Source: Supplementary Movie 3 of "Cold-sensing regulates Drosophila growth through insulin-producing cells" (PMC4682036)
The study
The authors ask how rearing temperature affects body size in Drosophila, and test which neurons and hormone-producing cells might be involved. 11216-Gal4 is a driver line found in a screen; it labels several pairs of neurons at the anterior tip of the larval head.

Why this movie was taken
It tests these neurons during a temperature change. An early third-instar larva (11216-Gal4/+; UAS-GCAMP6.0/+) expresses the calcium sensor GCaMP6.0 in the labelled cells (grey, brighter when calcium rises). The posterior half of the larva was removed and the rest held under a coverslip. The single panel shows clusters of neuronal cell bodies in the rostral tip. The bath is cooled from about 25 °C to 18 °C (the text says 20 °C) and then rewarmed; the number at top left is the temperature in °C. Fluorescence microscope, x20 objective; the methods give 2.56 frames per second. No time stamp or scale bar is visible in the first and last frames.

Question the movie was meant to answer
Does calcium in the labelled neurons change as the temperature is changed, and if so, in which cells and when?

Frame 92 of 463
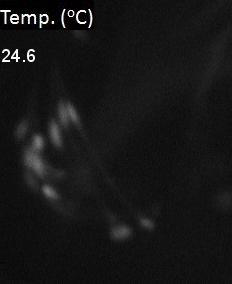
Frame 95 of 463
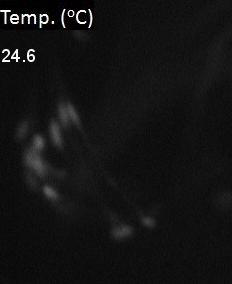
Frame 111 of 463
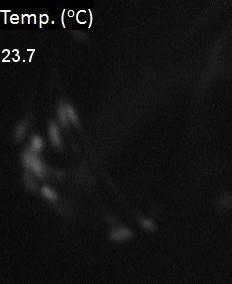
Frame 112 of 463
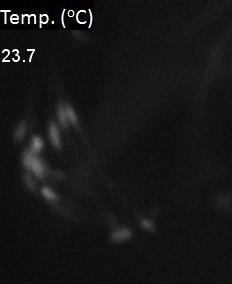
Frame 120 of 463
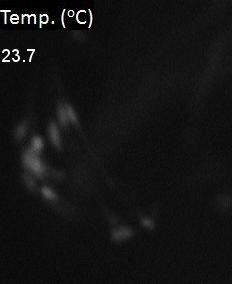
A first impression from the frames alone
Two cool-responsive groups switch on almost together but switch off about 15 s apart. Seen: both groups brighten within about 1 s of each other during the first degree of cooling. On rewarming the elongated somata are fading by frame 357 and nearly gone by 370-383, while the distant somata are still bright and reach half only near frames 397-407. The elongated group also adapts more in the cold. A fixed thermal delay between the two sites should give similar lags in both directions, so a 1 s on-lag with a 15 s off-lag argues for a difference between the cells. Inference: a more phasic and a more tonic cool-sensor type, or one type with different channel sensitivity or calcium clearance. If the groups are left and right homologues, the asymmetry would be unexpected.

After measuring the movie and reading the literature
Cool cells' sensory tips outlast their cell bodies
In one fly larva, calcium rose within about a second in three cool-sensing cell bodies and in distant bright spots, but on a single rewarming the spots stayed bright about 14 seconds longer, and the spots are probably the sensory tips of those same neurons, not a second group of cells.

The first reader saw two groups of cool-responsive cells that switch on together and switch off about 15 s apart. The timing is right; 'two groups of cells' is very probably wrong. Everything rests on one larva and one rewarming, with no second preparation, no membrane marker and no manipulation, so the cause is untested.

Timing. After drift tracking and flicker correction, the three elongated bodies reach half rise at frames 53-56 and the spots at 56-58, about 1 s later on average, with A3 and D2 overlapping. On rewarming, 3 of 3 bodies reach half plateau at 360-363 and 2 of 2 spots at 392-401, a lag of 13-15 s in four analysis variants, with non-overlapping bootstrap ranges. The spots adapt less only on average. Defocus is not supported.

Identity. In early cooling, 2 of 2 resolved processes light up between the elongated bodies and the spots. Published work gives each dorsal organ cool cell a dendrite bulb carrying the IR receptors, and the source paper describes DOG dendrites ending medial and posterior to the terminal organ. I therefore read the spots as bulbs of the same cells. The larger spot splits into two dots only late, so a three-to-three count is suggestive.

Meaning. One end of the cell seems to stay high in calcium while the other has emptied. The shaft to D2 switches off at graded times: proximal 358, middle 368, distal 384 with a wide range, spot 399. Thermal lag is implausible over this distance. A static saturation difference fails on hysteresis, and one slow filter of the soma trace would delay onset. Continued influx into the bulb and slow clearance from it both remain open; I cannot choose.

Against my reading: A1 and A2 rise before the spots, although the sensory ending might be expected to lead; the curved-cluster cells, which are not bulbs, also fall late, at 377-392; the shaft signal is weak.

Source and novelty. Fig. 3e plots the three bodies and the curved cluster but not the spots, which appear unlabelled in Fig. 3d. Supplementary Figs 11 and 12 show no bulb trace. The nearest paper I opened, PMC8055001, shows the same cells and bulbs and a rapid fall on warming; what is left as new is the late bulb. Two key papers could not be read, and compartment differences are a known kind. Decisive check: confocal imaging of bulb and soma of one Ir21a-labelled cell through a warming step.

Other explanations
1. Two cool-sensor cell types (first reader): against it, the joining processes (2 of 2) and the graded shaft timing. About 0.06.
2. Left-right homologues: a contralateral organ should have its own cluster and its processes should not end at this soma group. About 0.02.
3. Local temperature lag: heat crosses about 100 um in about 0.1 s (established physics; scale assumed). Below 0.02.
4. Slow calcium clearance or buffering in the bulb: fits the slow decay and weaker adaptation. One linear low-pass of the soma trace fails (best tau 8 frames leaves rms 4.3; tau of 15 or more delays onset by 6 frames or more), but clearance slower than filling remains open. About 0.45 as main cause, no worse than influx.
5. GCaMP saturation or slow unbinding: a static relation is excluded by hysteresis (at soma 0.25 the spots read 0.21 at onset and about 0.5 late in the cold). May contribute, about 0.15.
6. Focus, drift, bleaching, flicker: lag unchanged with or without gain correction; sharpness stable. About 0.03.
7. A-type and B-type cool cells: may explain the late-rising A3 but all three somata switch off within about 2 frames, so not the off-lag.
8. The somata are the exception: slow first warming shuts the cool-cell somata while spots and curved-cluster cells (377-392) follow the later faster warming. This is compatible with the bulb reading and does not tell influx from clearance.

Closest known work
Nearest opened: PMC8055001. Same three cool cells with dendrite bulbs; GCaMP rises on cooling, declines only subtly at constant cold and drops rapidly on warming. Left as new: a bulb that stays bright about 14 s after its soma region has faded. No bulb trace in the passages read.
PMC4851551 (opened): somata and dendritic bulbs defined with Ir21a-Gal4, cooling and warming imaged; no bulb-versus-soma kinetics found.
PMC11459462 (opened): A-type and B-type cool cells with different dynamics; a difference among cells, not between soma and spot.
PMC10641456 (opened): cool-cell responses across larval stages; no compartment comparison seen.
PMC9701816 (searched inside): no match for bulb, soma or cell type.
PMC6038709 (opened): Na/Ca exchanger mainly in outer dendrites of fly olfactory neurons and almost absent in somata; cites dendrite-first calcium in Xenopus. A precedent for compartment differences in another neuron.
PMC4299240, recalled as Klein 2015, could not be opened; Hernandez-Nunez 2021 was not found. Both could contain bulb traces.

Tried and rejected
Raw, gain-corrected, annulus and larger-ROI traces all give 13-15 s. Static soma-to-spot relation rejected by hysteresis; single low-pass of soma rejected because it delays onset. My earlier statement that the shaft simply switches off with the soma was withdrawn: times are graded along it. A firm three-to-three count was withdrawn. The proximal-to-distal onset gradient is not claimed as propagation because of soma glare. First tracking attempt failed on a library error. Movie 4 lacks identifiable bulbs. Exact temperature at each fade is not claimed: labels change about every 25 frames while Fig. 3e draws a gradual rise starting while the label still reads 20.5.

